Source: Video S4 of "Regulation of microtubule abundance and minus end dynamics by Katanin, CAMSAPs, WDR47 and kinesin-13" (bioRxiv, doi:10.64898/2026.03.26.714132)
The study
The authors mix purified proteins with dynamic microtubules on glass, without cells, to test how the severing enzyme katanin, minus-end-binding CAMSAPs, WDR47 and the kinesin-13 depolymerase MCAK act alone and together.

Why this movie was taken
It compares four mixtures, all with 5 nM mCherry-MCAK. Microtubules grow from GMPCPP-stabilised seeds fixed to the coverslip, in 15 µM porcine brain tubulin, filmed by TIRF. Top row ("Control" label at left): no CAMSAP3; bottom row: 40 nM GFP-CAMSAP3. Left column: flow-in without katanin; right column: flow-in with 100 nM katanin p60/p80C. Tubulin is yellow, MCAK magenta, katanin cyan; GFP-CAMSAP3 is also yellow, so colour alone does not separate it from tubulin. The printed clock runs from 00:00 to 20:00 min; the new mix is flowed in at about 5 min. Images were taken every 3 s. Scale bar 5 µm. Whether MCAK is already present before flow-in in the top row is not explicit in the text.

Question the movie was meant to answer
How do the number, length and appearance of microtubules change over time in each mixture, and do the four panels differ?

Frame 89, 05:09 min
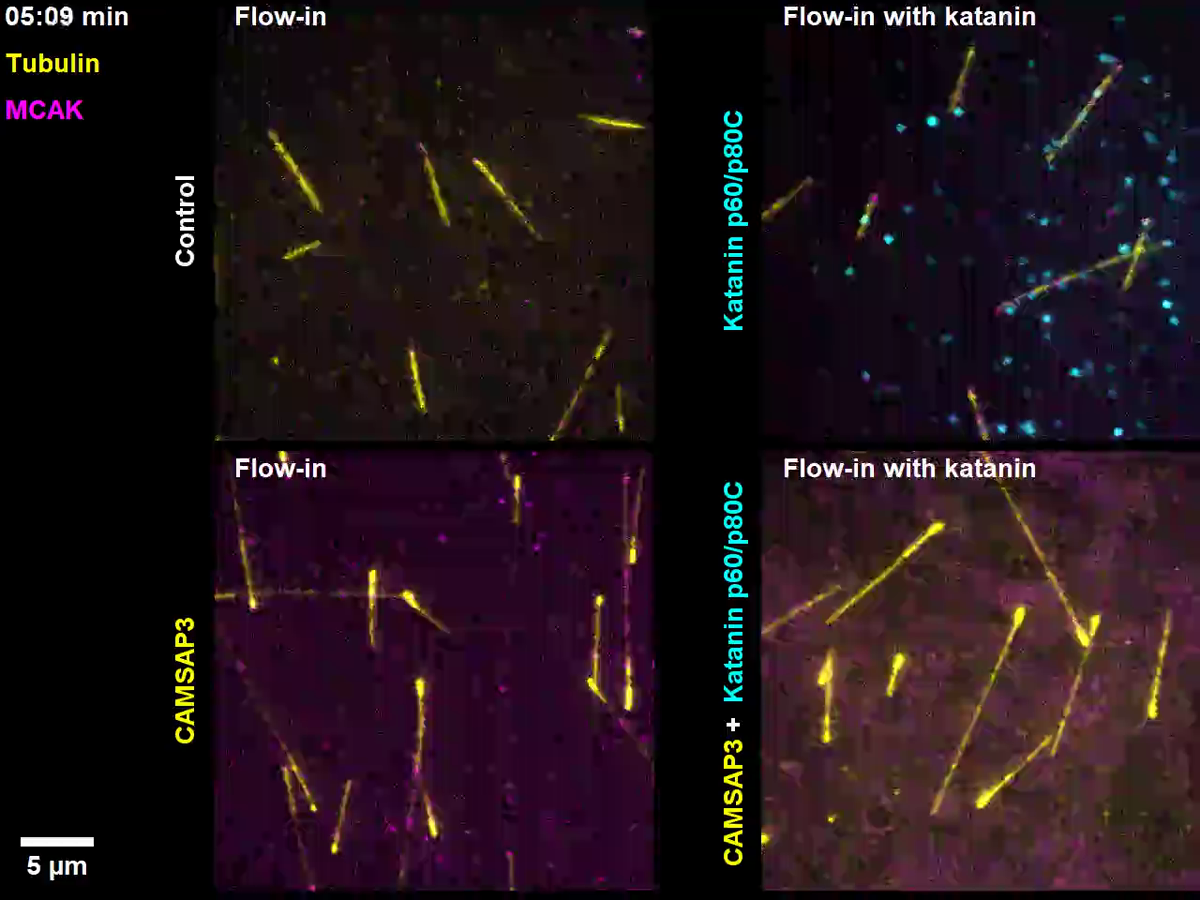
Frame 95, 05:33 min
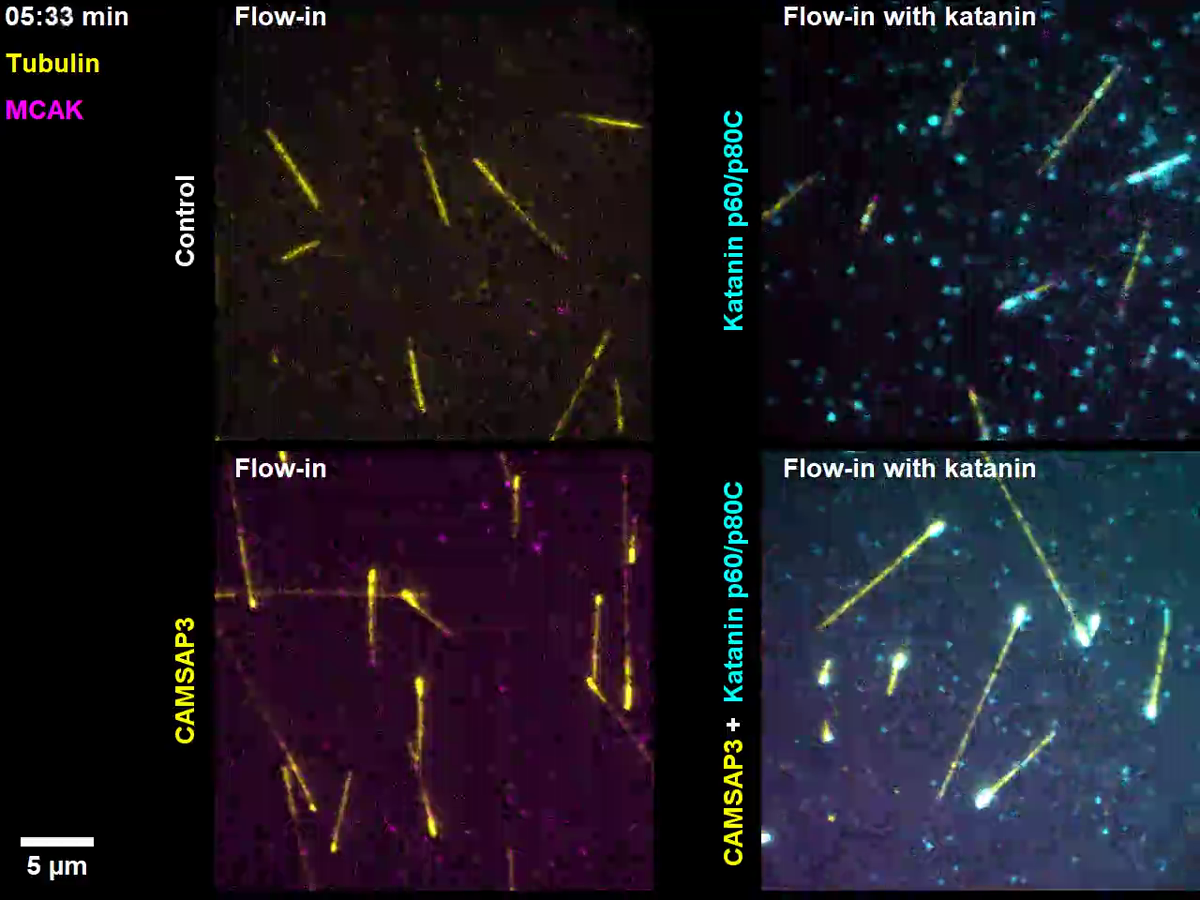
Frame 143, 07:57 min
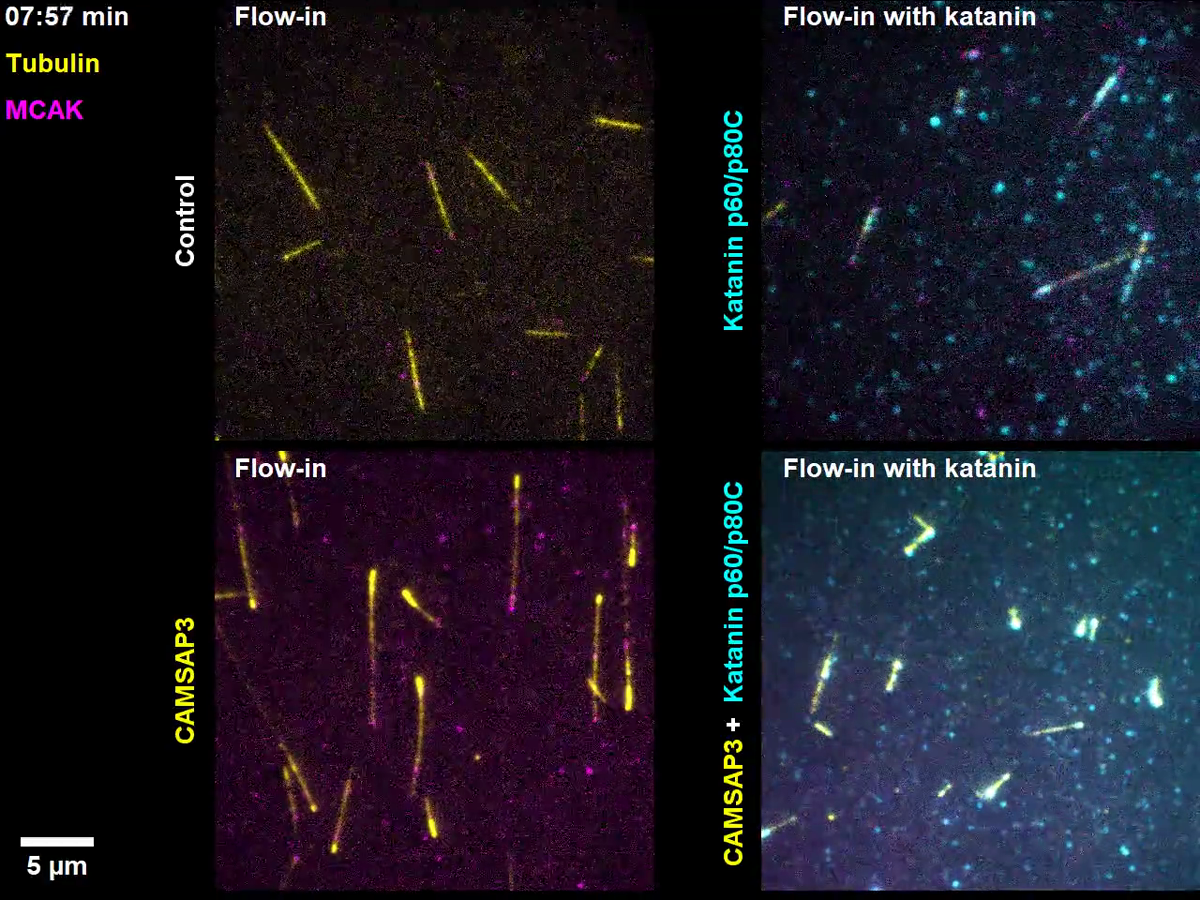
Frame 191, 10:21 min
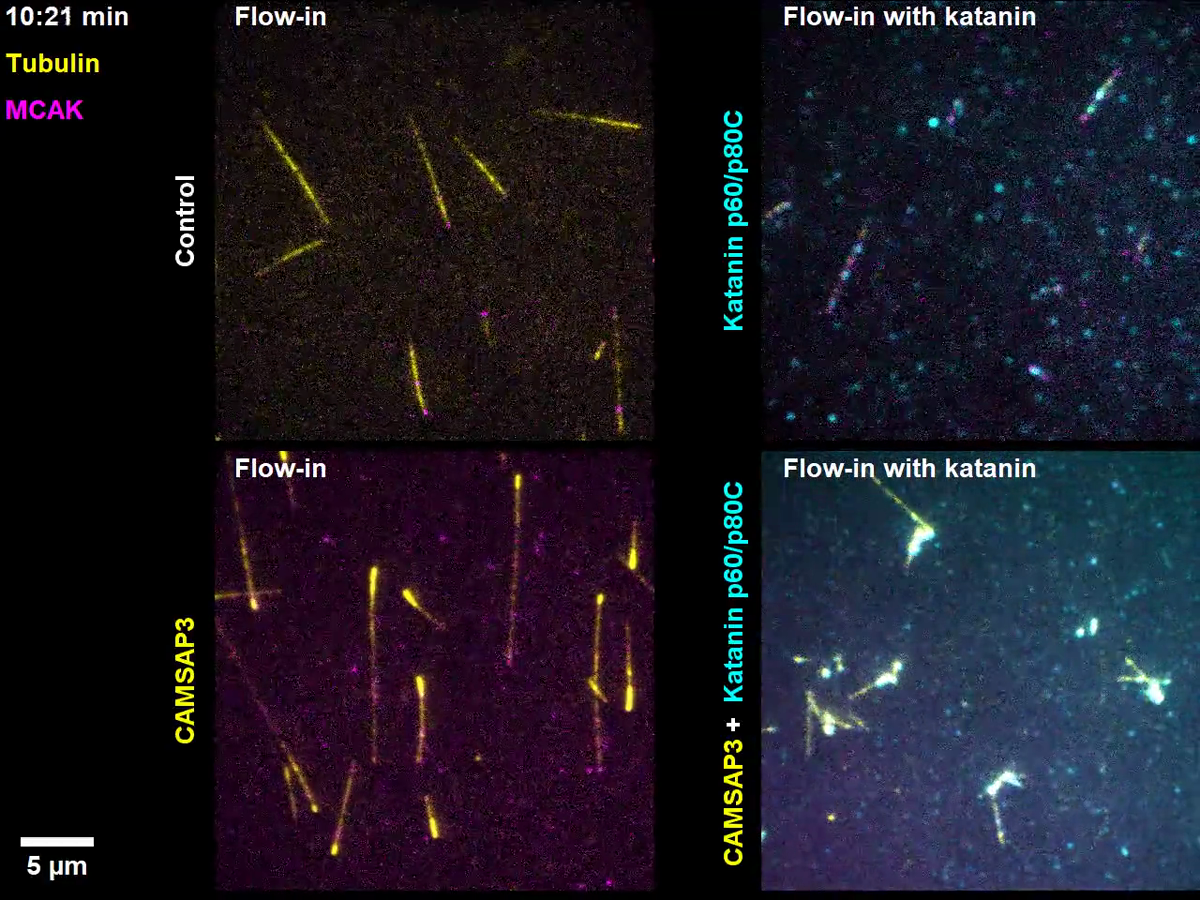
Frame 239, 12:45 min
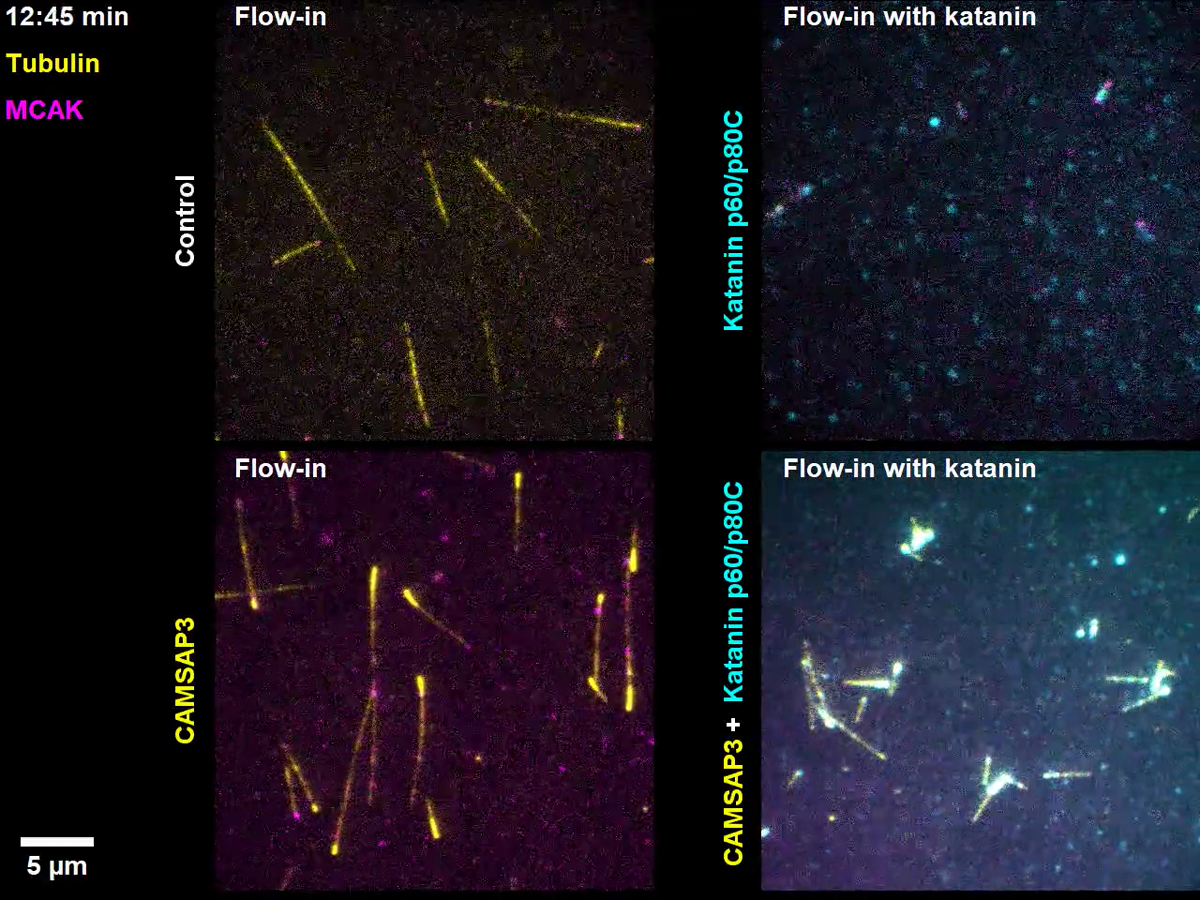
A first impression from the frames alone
New filaments leave the capped, presumed minus end at large angles to the old axis. Frames: before katanin, each capped microtubule extends away from its bright end. After the long extensions collapse, new arms start at or beside the cap instead. The upper cap sends one out at roughly a right angle by 07:57, the central cap sends one away from its former extension by 08:30-09:36, the lower cap sends one by 09:03, and the right-edge cap sends several sideways by 09:03-09:36. None of these four first restores a long extension along its original axis. Inference: minus ends may be held together in a CAMSAP3-katanin patch so that plus ends splay outward, making a small aster. Candidate sources are severed pieces swivelling while tethered at their minus ends, capture of drifting fragments, or CAMSAP3-promoted nucleation. The notes report radiating clusters, but the repeated origin at the capped end is more specific and points to minus-end focusing.

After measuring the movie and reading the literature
Cut microtubule stubs regrow sideways, not only from caps
After katanin cuts microtubules whose minus ends are coated with CAMSAP3, new filaments grow sideways from the stubs, but in this movie only two of six stubs clearly grew their first one from the coated end.

Sideways regrowth is real, but its claimed origin is only partly right. All six followed stubs in the CAMSAP3+katanin panel grew a first filament off the old axis; only two, upper and lower, clearly grew it from the capped end. The right-edge stub grew first from its middle, then from its far end; the mid-left one grew from its uncapped end; the left lower one first swivelled; the central one is a drifting blob. The right-edge stub had also regrown along its old axis before collapsing, contrary to the reader.

The upper filament is turned 102-108 degrees and the lower about 130. The upper grows at 1.87 µm/min, equal to the same microtubule's plus end before flow-in (1.90), and far above the roughly 0.1 µm/min plotted for CAMSAP3 minus ends. The lower is slower, 1.23. The growing tips are therefore very probably plus ends, by inference; no plus-end marker was used.

The deciding tests, separate colours for seed, CAMSAP3 and plus ends, or mutants, cannot be run on this movie. Video S3 has CAMSAP3 in its own colour, although without MCAK and with full-length katanin. There, by eye, 4 of 11 coated stretches bend or swing before an angled filament grows; 2 grow one with no swing seen, 1 looks like a landing filament, 3 are unclear and 1 has no clear arm. In the clearest case a stretch kinks within 9 s and a filament then leaves the corner, opposite to the swung piece. So cut, swing and regrow is a common route, about 50% as the most frequent, and not the only one. For the two clear cap cases in Video S4 it was not seen. Gathered minus ends, landing fragments and local nucleation remain open.

Controls: no sideways arms were seen in the viewed frames without CAMSAP3 or without katanin, but microtubules largely vanish in the former. Angled fragments also occur in Video S1 without CAMSAP3.

The paper already reports severed pieces regrowing into 'brush-like structures', and Fig. 4F and Fig. 7 draw joined minus ends with splayed plus ends for this very mixture. The core idea is thus the authors' own. The nearest other paper opened, PMC9239687, makes CAMSAP asters by nucleation without katanin. What remains is small: the large angles, the spread of origins and the occasional swing, each from single fields.

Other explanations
1) Minus ends gathered in a CAMSAP3-katanin patch, plus ends splayed (the reader, and the authors' schemes): about 45% as a contributor, not exclusive of swinging. For: late fans from white patches in S2 and S3; 2 of 6 S4 cap origins; S3 arms without a visible swing (A, F). Against as the general rule: 3 of 6 S4 first arms start elsewhere or after a swivel; in S3 stretch G the minus end appears to lie at the far tip, not at the arm's origin.
2) Capture or landing of loose fragments: about 25%. For: free pieces cross the field at f105-148; S3 stretch I; E2 is caught by a neighbour. Against: upper and lower S4 arms lengthen from short stubs in place.
3) CAMSAP3-promoted nucleation: about 10%. For: CAMSAP2/3 form asters at higher concentration; A and F show no swing. Against: 40 nM is below the 250 nM at which CAMSAP2 asters were detected; none seen without katanin.
4) Minus-end growth from the cap: under 3%, by rate.
5) Display or registration artefact: under 2%.
(1-4 overlap and need not sum to 100.)

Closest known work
Nearest opened paper: the source preprint, 10.64898/2026.03.26.714132. Same: cutting, persistence, regrowth and minus-end-together fans, drawn for this mixture. Left as new: large measured angles (about 100-145 deg in three remnants, against the small forward angle drawn), spread of origins along the stub, and swings. PMC9239687 (opened in passages): microtubules radiate from CAMSAP2 condensates, CAMSAP3 by EM at 1 µM; no katanin, no severed seeds, new nucleation. PMC8490363 and PMC10940162: abstracts only; katanin-made seeds stabilised by Camsaps in cilia, and CAMSAPs at gamma-TuRC. Jiang 2017, Jiang 2018 and Shen 2026, cited by the source, were not found in the open collection and not read.

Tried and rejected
Origin concentrated at caps as a rule: rejected, 2 of 6 clear. Swing as the near-universal source: weakened by the added count, 4 of 11 for, 3 of 11 against, 3 unclear, 1 without an arm. Rate fits for the mid-left arm (tracker jumped) and right-edge on-axis phase (growth then collapse, 0.36±0.35) not used. Minus-end growth rejected by rate. Splitting CAMSAP3 from tubulin in S4 impossible. An angle distribution was not made: one field.

